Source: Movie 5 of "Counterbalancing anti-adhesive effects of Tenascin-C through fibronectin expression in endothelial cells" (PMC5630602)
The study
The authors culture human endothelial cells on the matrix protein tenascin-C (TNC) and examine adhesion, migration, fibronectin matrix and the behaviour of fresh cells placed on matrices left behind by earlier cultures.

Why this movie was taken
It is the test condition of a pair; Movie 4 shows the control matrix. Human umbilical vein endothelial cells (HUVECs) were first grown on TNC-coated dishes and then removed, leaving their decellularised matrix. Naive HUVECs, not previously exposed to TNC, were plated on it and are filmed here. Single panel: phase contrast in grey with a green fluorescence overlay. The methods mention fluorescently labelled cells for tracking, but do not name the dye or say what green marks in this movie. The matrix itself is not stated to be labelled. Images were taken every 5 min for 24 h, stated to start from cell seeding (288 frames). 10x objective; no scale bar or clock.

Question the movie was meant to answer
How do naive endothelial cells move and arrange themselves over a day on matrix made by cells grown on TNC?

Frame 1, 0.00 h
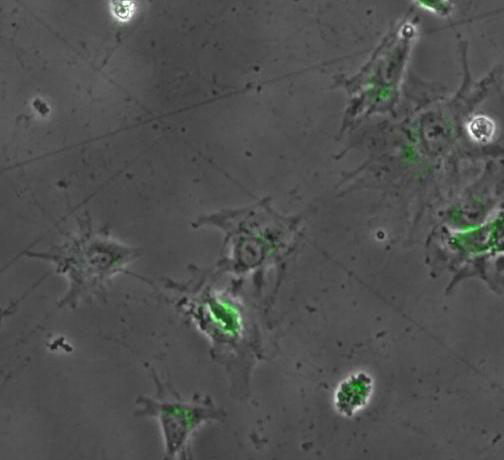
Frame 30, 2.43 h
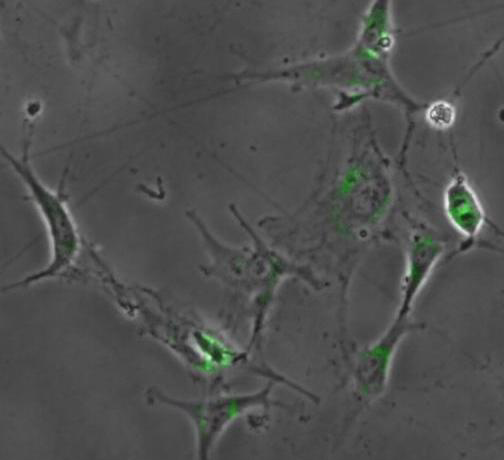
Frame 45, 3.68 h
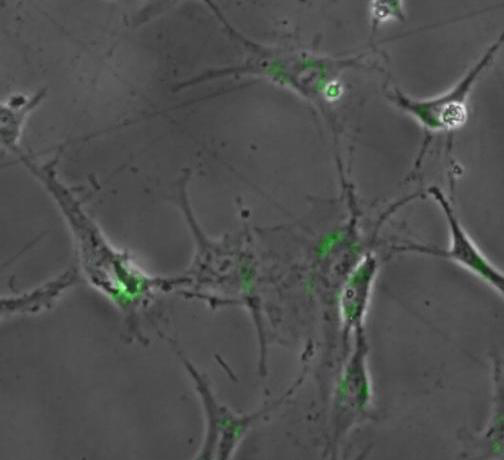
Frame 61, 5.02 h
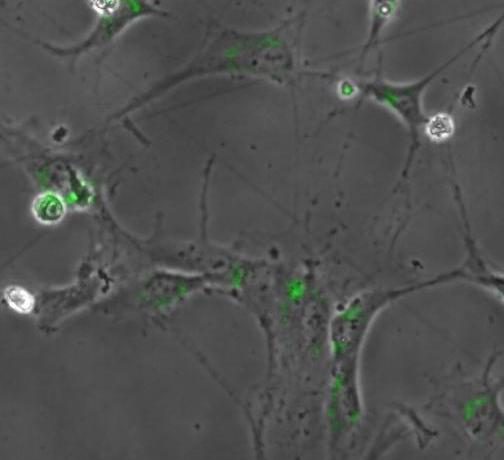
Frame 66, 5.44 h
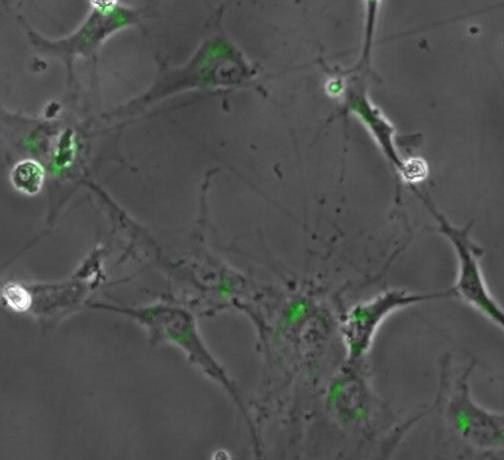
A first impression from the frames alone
Cells abandon matrix that had supported their spreading, and most of it stays empty. Seen: at 0 h spread cells lie scattered over ground that is bare at 24 h. They draw into strands and then a cord. Covered area falls from about 30% to 21% (values in the summary) even though several divisions add cells. Because this ground held spread cells earlier, a pre-existing non-adhesive patch is not enough to explain the emptying. Inference: either cell-cell pull outcompetes matrix grip (an active dewetting of the cell layer), or the cells strip, endocytose or otherwise change the matrix so it grips less well afterwards. The second idea, that cells degrade the adhesiveness of their own ground, is not raised by the background.

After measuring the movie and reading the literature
Vessel cells leave earlier ground, forming cords
In one movie, blood-vessel cells abandon most of the ground they first spread on as they gather into a cord; in the control movie, dark specks on the ground vanish more often where cells linger, but nothing shows that this makes the ground less sticky.

What cannot be tested comes first. There is one field on TNC-enriched matrix, no matrix label, no force or junction data and no reseeding. Cause is therefore inferred throughout.

Endothelial cells that start scattered on matrix left by TNC-grown cells do leave most of the ground they first spread on. Three of four boxes around starting cells fall from about three-quarters covered to 8% or less; the fourth, on the path of the later cord, stays full. The emptying is not steady. Coverage rises from 0.31 to 0.39 at about 5-7 h as cells spread and link, then falls to 0.21 as strands fuse. Original ground is retained only slightly less than chance (21 against 27%). Cell number looks flat by eye, about ten at both ends, and at least two starting cells leave by the left edge.

Cord formation fits best. The paper reports longer, less branched cords on this matrix, and Fig 5a shows wide gaps between them. Net coverage falls in none of the four other movies, though three of them also have much vacated ground.

The reader's second idea, that cells change their own ground, splits in two. The first half has support only in the control movie. Movie 4's ground is dotted with fixed dark specks. Of 255, 58% survive a first covering against 92% of uncovered specks over the same interval. Under an hour costs nothing; two to four hours leaves 43%, longer 23%. The excess loss is 0.34 (0.28 to 0.40 over 35 tiles), and 5 of 88 followed losses return. Against this, some specks are only shifted, some uncovered ones vanish too, and specks may be debris. Movie 5 does not repeat it: specks vanish from uncovered ground, and a small matched test of short exposures goes the wrong way (93 against 68%, n=15).

The second half, that cleared ground grips less, is not established. In Movie 5, visited ground is re-covered less than never-visited ground in six of nine comparisons, but three of the six rest on under 250 pixels and three comparisons go the other way. In Movie 4, where speck loss is shown, visited ground is re-covered more in seven of nine, equally in one and less in one.

Endothelial cells are known to recruit matrix as networks form on gels and fibres (PMC6327038); visited ground attracts cells in another system (PMC8257581). What remains new is small: speck loss that grows with dwell time on one control field. Staining fibronectin and TNC before and after cell passage, then reseeding, would decide it.

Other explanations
1. Cells remove or shift visible specks (seen in Movie 4, 1 of 1 testable movie; about 0.85 there. That the specks are adhesive matrix: about 0.4, untested). For: of 255 specks, 58% survive first covering against 92% matched; difference -0.34 (tile-bootstrap 95% CI -0.40 to -0.28, 35 tiles). By dwell: 0.5-1 h 95 v 95% (n=59), 1-2 h 72 v 94% (n=74), 2-4 h 43 v 92% (n=53), over 4 h 23 v 87% (n=69). Thresholds 0.35 and 0.65 give 61 and 57%. Of 88 lost specks with enough later bare windows, 5 reappear. Against: no loss in under 1 h; an 11 px search raises survival to 69%, so some are only shifted; specks scored as uncovered are lost too (down to 65% present of 49 at frame 179), perhaps under thin processes the mask misses; in Movie 5 the matched test goes the wrong way (93 v 68%, n=15, nearly all short exposures); the specks are unlabelled and may be decellularisation debris.
2. Cleared ground grips less and so stays empty (about 0.1). Visit history was tested, adhesion was not. Movie 5, re-covering within 6 h, visited v never: lower for visited in 6 of 9 comparisons (63 v 86%, 37 v 49% at 6.5 h; 59 v 100%, 40 v 95% at 10.5 h; 61 v 100%, 18 v 44% at 14.5 h) and higher in 3 (51 v 27%, 16 v 13%, 11 v 0%). Three of those six rest on 242, 19 and 2 never-visited pixels and one on 768. At 30 min, early, visited is lower at 10-100 px (for example 0.7 v 2.9% at 50-100 px) but higher at 1-10 and over 100 px. Movie 4, where speck loss is shown: visited is higher in 7 of 9, equal in 1, lower in 1 (10 v 54%). Pixels are not independent and position confounds history.
3. Cells left the field (contributory about 0.5, sole cause about 0.1): at least 2 starters exit left; others enter.
4. Drift, focus or mask artefact (under 0.05): four thresholds, drift correction and the persistent scratch argue against.

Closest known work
Nearest: PMC6327038 (opened at passages). HUVECs on Matrigel, and ECs on synthetic fibres, pull matrix beneath themselves while networks form; embedded beads move with it, the change is permanent, contractility inhibitors block it and crosslinking impairs it. Same: cells relocate matrix as networks form. Different: deformable gels or fibres rather than thin decellularised matrix. Left as new: dwell-time-dependent loss of fixed unlabelled specks on one control matrix field, which is a modest addition.
PMC8257581 (opened at passages): MDCK and other cells leave footprints that favour return to visited areas, and conditioned substrate aids adhesion. Opposite in sign to the reader's idea; same direction as 7 of 9 Movie 4 comparisons, but not as 6 of 9 in Movie 5.
PMC10198726 (abstract only): neural crest leaders remodel punctate fibronectin. PMC3090403 (abstract only): cells rearrange and degrade adsorbed matrix proteins. One search for tissue dewetting gave nothing close.

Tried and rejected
A first mask in Movie 4 counted specks as cells (0.45 coverage at frame 1) and was replaced. Registration on raw images failed and was replaced by background registration. One script returned nothing and was rerun in smaller form. Early 30-min re-covering rates in Movie 5 suggested avoidance at 10-100 px; the 6 h test keeps that sign in 6 of 9 comparisons but with tiny never-visited areas, and reverses in 3, so it was not accepted. Movie 5 speck loss was not used as evidence for cells: uncovered specks vanished too, and the matched test went the wrong way (93 v 68%, n=15). Movie 5 background speck density rose again late (2.6 to 7.9 per 10,000 px), perhaps from settling debris or scratch detections, which also argues against steady stripping there.

